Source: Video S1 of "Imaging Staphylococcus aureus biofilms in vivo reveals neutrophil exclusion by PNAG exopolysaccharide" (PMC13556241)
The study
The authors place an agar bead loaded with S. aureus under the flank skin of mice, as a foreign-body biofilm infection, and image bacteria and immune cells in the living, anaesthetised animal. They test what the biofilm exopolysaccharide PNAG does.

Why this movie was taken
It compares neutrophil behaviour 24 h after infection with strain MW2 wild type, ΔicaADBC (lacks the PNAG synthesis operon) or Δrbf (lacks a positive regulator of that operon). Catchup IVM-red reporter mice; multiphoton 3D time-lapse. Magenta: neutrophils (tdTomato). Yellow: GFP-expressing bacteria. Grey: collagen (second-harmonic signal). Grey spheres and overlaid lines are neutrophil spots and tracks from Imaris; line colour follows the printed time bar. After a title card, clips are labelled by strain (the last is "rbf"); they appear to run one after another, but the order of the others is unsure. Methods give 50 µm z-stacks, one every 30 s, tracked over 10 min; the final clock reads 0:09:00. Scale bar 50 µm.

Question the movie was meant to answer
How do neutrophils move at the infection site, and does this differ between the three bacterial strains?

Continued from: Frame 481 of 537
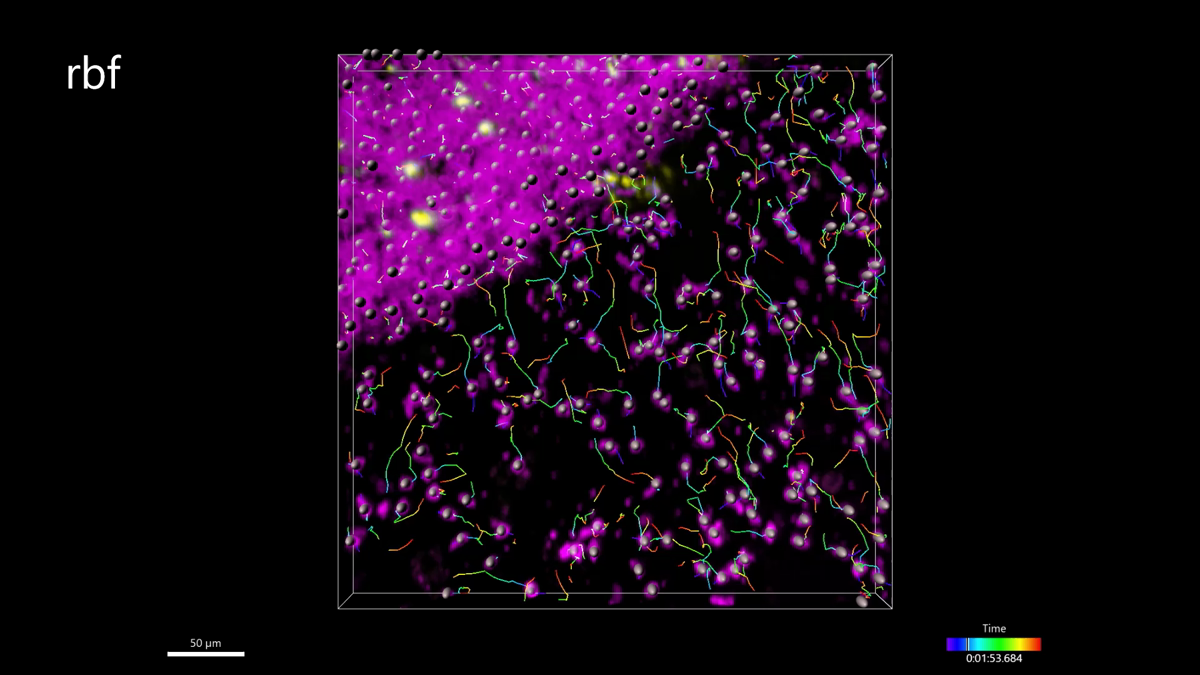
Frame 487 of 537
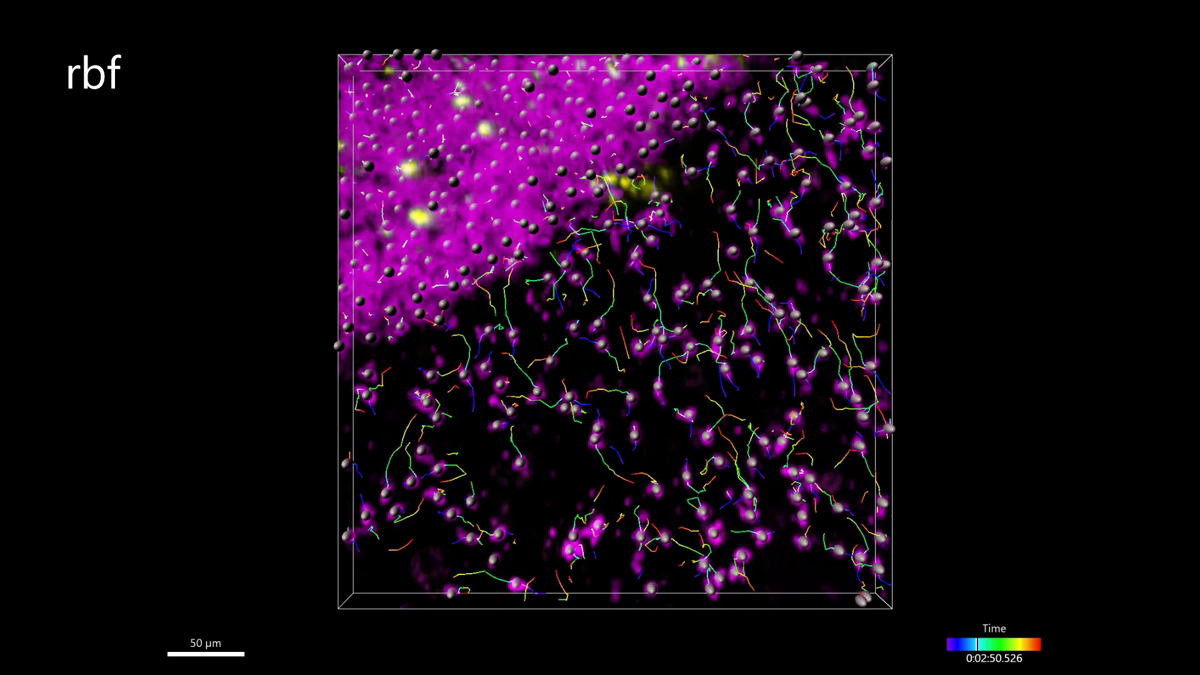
Neutrophils outside the Δrbf infiltrate keep crawling toward it. Over 57 s, one well-separated cell advances about 10 µm inward and several others about 6-7 µm along their tracks, while some barely move. The larger bacterial foci shift only about 2 µm, so tissue drift cannot explain the faster cells. Their speeds overlap those near the other strains, again suggesting that basic crawling does not depend on normal Rbf control of PNAG; the pauses fit amoeboid cells waiting or probing for a gap.

Most foci again fade and the infiltrate loosens into separate cells at 2:22 on this replay's clock, the same stack that showed this at 2:06 before. Both are back in the next stack, so this is a change in imaged depth, not killing or dispersal. With the dense neutrophil signal thinned, most tracks inside prove only a few micrometres long, several carrying both early and late times, which favours real confinement. Long tracks are rarer here than inside the ΔicaADBC infiltrate, but tissue drift there and differences in cell packing could account for that. Many neutrophil spots disappear in that stack, however, so broken links probably shorten other tracks.

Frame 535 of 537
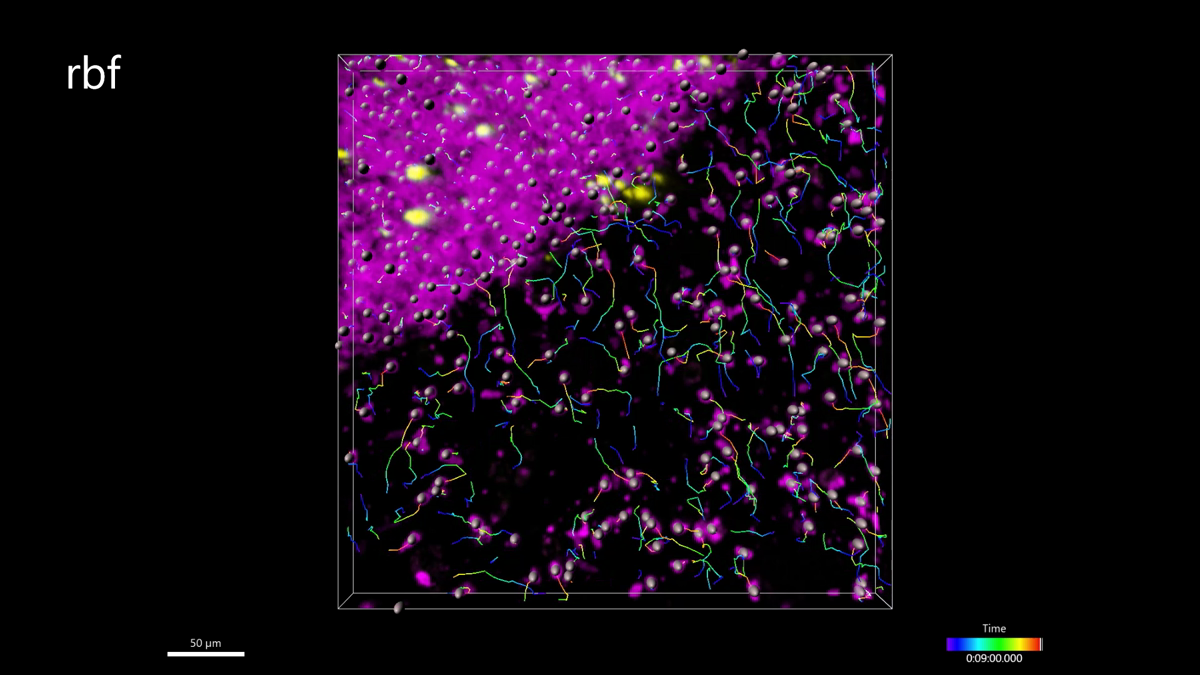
Neutrophils outside the Δrbf infiltrate sustain their inward crawling to the end of the recording. Over 6.2 minutes, one well-separated cell follows a smoothly curved path about 55 µm toward the infiltrate (near 9 µm per minute), while others turn sideways or stay local. This persistence supports moderate chemotaxis with some steering by the matrix possible. Brief bright groupings far from the bacteria come apart again, so any signalling between neutrophils there did not build a lasting swarm.

The packed infiltrate keeps its margin, and its tracks remain short. The bacterial foci persist, but one shifts about 6 µm relative to its neighbour, mostly after 6 minutes, and roughly doubles in brightness; tissue drift alone would move both. A phagocyte may be carrying it, or another aggregate may have entered the imaged depth.

Across the three strains, approach looks similar, and crawling far from the infiltrate is near 5 µm per minute in each. Confinement is seen in all, though more tracks exceed 10 µm inside the ΔicaADBC infiltrate. PNAG is therefore not essential for either behaviour, although single fields cannot establish or exclude modest differences, and killing was not measured.

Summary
One day after infection, mouse skin holds *S. aureus* as GFP-positive foci packed round by neutrophils, with a looser zone of crawling neutrophils in the collagen beyond. This dense infiltrate was already present at the start of all three clips, so its assembly was not seen.

Over about 9 minutes per strain, neutrophils outside crawled by amoeboid shape change. They typically moved at about 3-7 µm per minute, with a few making net progress of 8-9, and about half or more of the outer cells gained ground on the infiltrate, while others ran sideways, looped or paused. Bacterial peptides, C5a and LTB4 probably guide them. Near the wild-type and Δrbf infiltrates, inward progress fell almost to nothing, less so near ΔicaADBC. Inside, most tracks stayed short and kinked, consistent with engagement, crowding or swarm-like arrest, although packed cells are hard to link.

Most bacterial foci held position. Apparent losses fit changes in imaged depth: gradual near wild type after 3 minutes and near ΔicaADBC throughout, and abrupt for a single stack near ΔicaADBC (about 7:30) and Δrbf (about 2:06), after which the brighter foci returned. Killing was not shown.

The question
Neutrophils near all three strains crawl with a partial inward bias and make little net progress within the infiltrate. Far from the infiltrate, typical speed is about 5 µm per minute in each clip, so I see no clear difference in crawling. The inward bias looks somewhat weaker, and tracks inside the infiltrate somewhat longer, near ΔicaADBC, but one field per strain cannot show that PNAG is the cause. PNAG synthesis is therefore not essential for recruitment by 24 h, interstitial crawling or apparent confinement, and neither is Rbf.

The movie answers the first half clearly for cells outside the infiltrate, and less securely inside it. It answers the strain comparison only partly: depth drift and differing cell density could hide or mimic modest differences. The best evidence is the tracks in frames 171 and 235 (wild type), 313, 350 and 385 (ΔicaADBC), and 481, 484 and 535 (Δrbf).

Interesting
1. Neutrophils are confined even away from visible bacteria. Crowding or shared LTB4 signals may hold them, besides phagocytosis; in mouse ear, phagocytes also moved more slowly and less straight toward *S. aureus* biofilm than toward planktonic cells [PMC8435793]. Tracks over 10 µm are commoner inside the ΔicaADBC infiltrate than inside the others. Moderately sure of confinement, unsure of its cause and of the strain difference. Test: label a sparse subset of neutrophils for reliable tracking in many mice, block the LTB4 receptor BLT1, and add a viability dye.

2. ΔicaADBC foci look smaller and more scattered than those of wild type, which has a patch about 70 µm wide, or Δrbf, which has a chain about 40-50 µm long. PNAG may hold aggregates together, with Δrbf perhaps retaining enough. Low confidence, since fields and sharpness differ. Test: measure aggregate volumes across many mice, with PNAG staining and *ica* complementation.

3. Many inward paths run nearly parallel, yet collagen need not channel them. Near ΔicaADBC the visible fibres mostly cross the paths; near Δrbf the two share a general direction, but individual paths follow their local fibres no better than chance. This agrees with the view that neutrophils follow attractants, not predetermined tissue paths [PMC9038224]. Moderately sure for ΔicaADBC, less for Δrbf, because fibres and tracks were compared in projection. Test: correlate track and fibre angles in three dimensions, then disturb the matrix locally with collagenase.

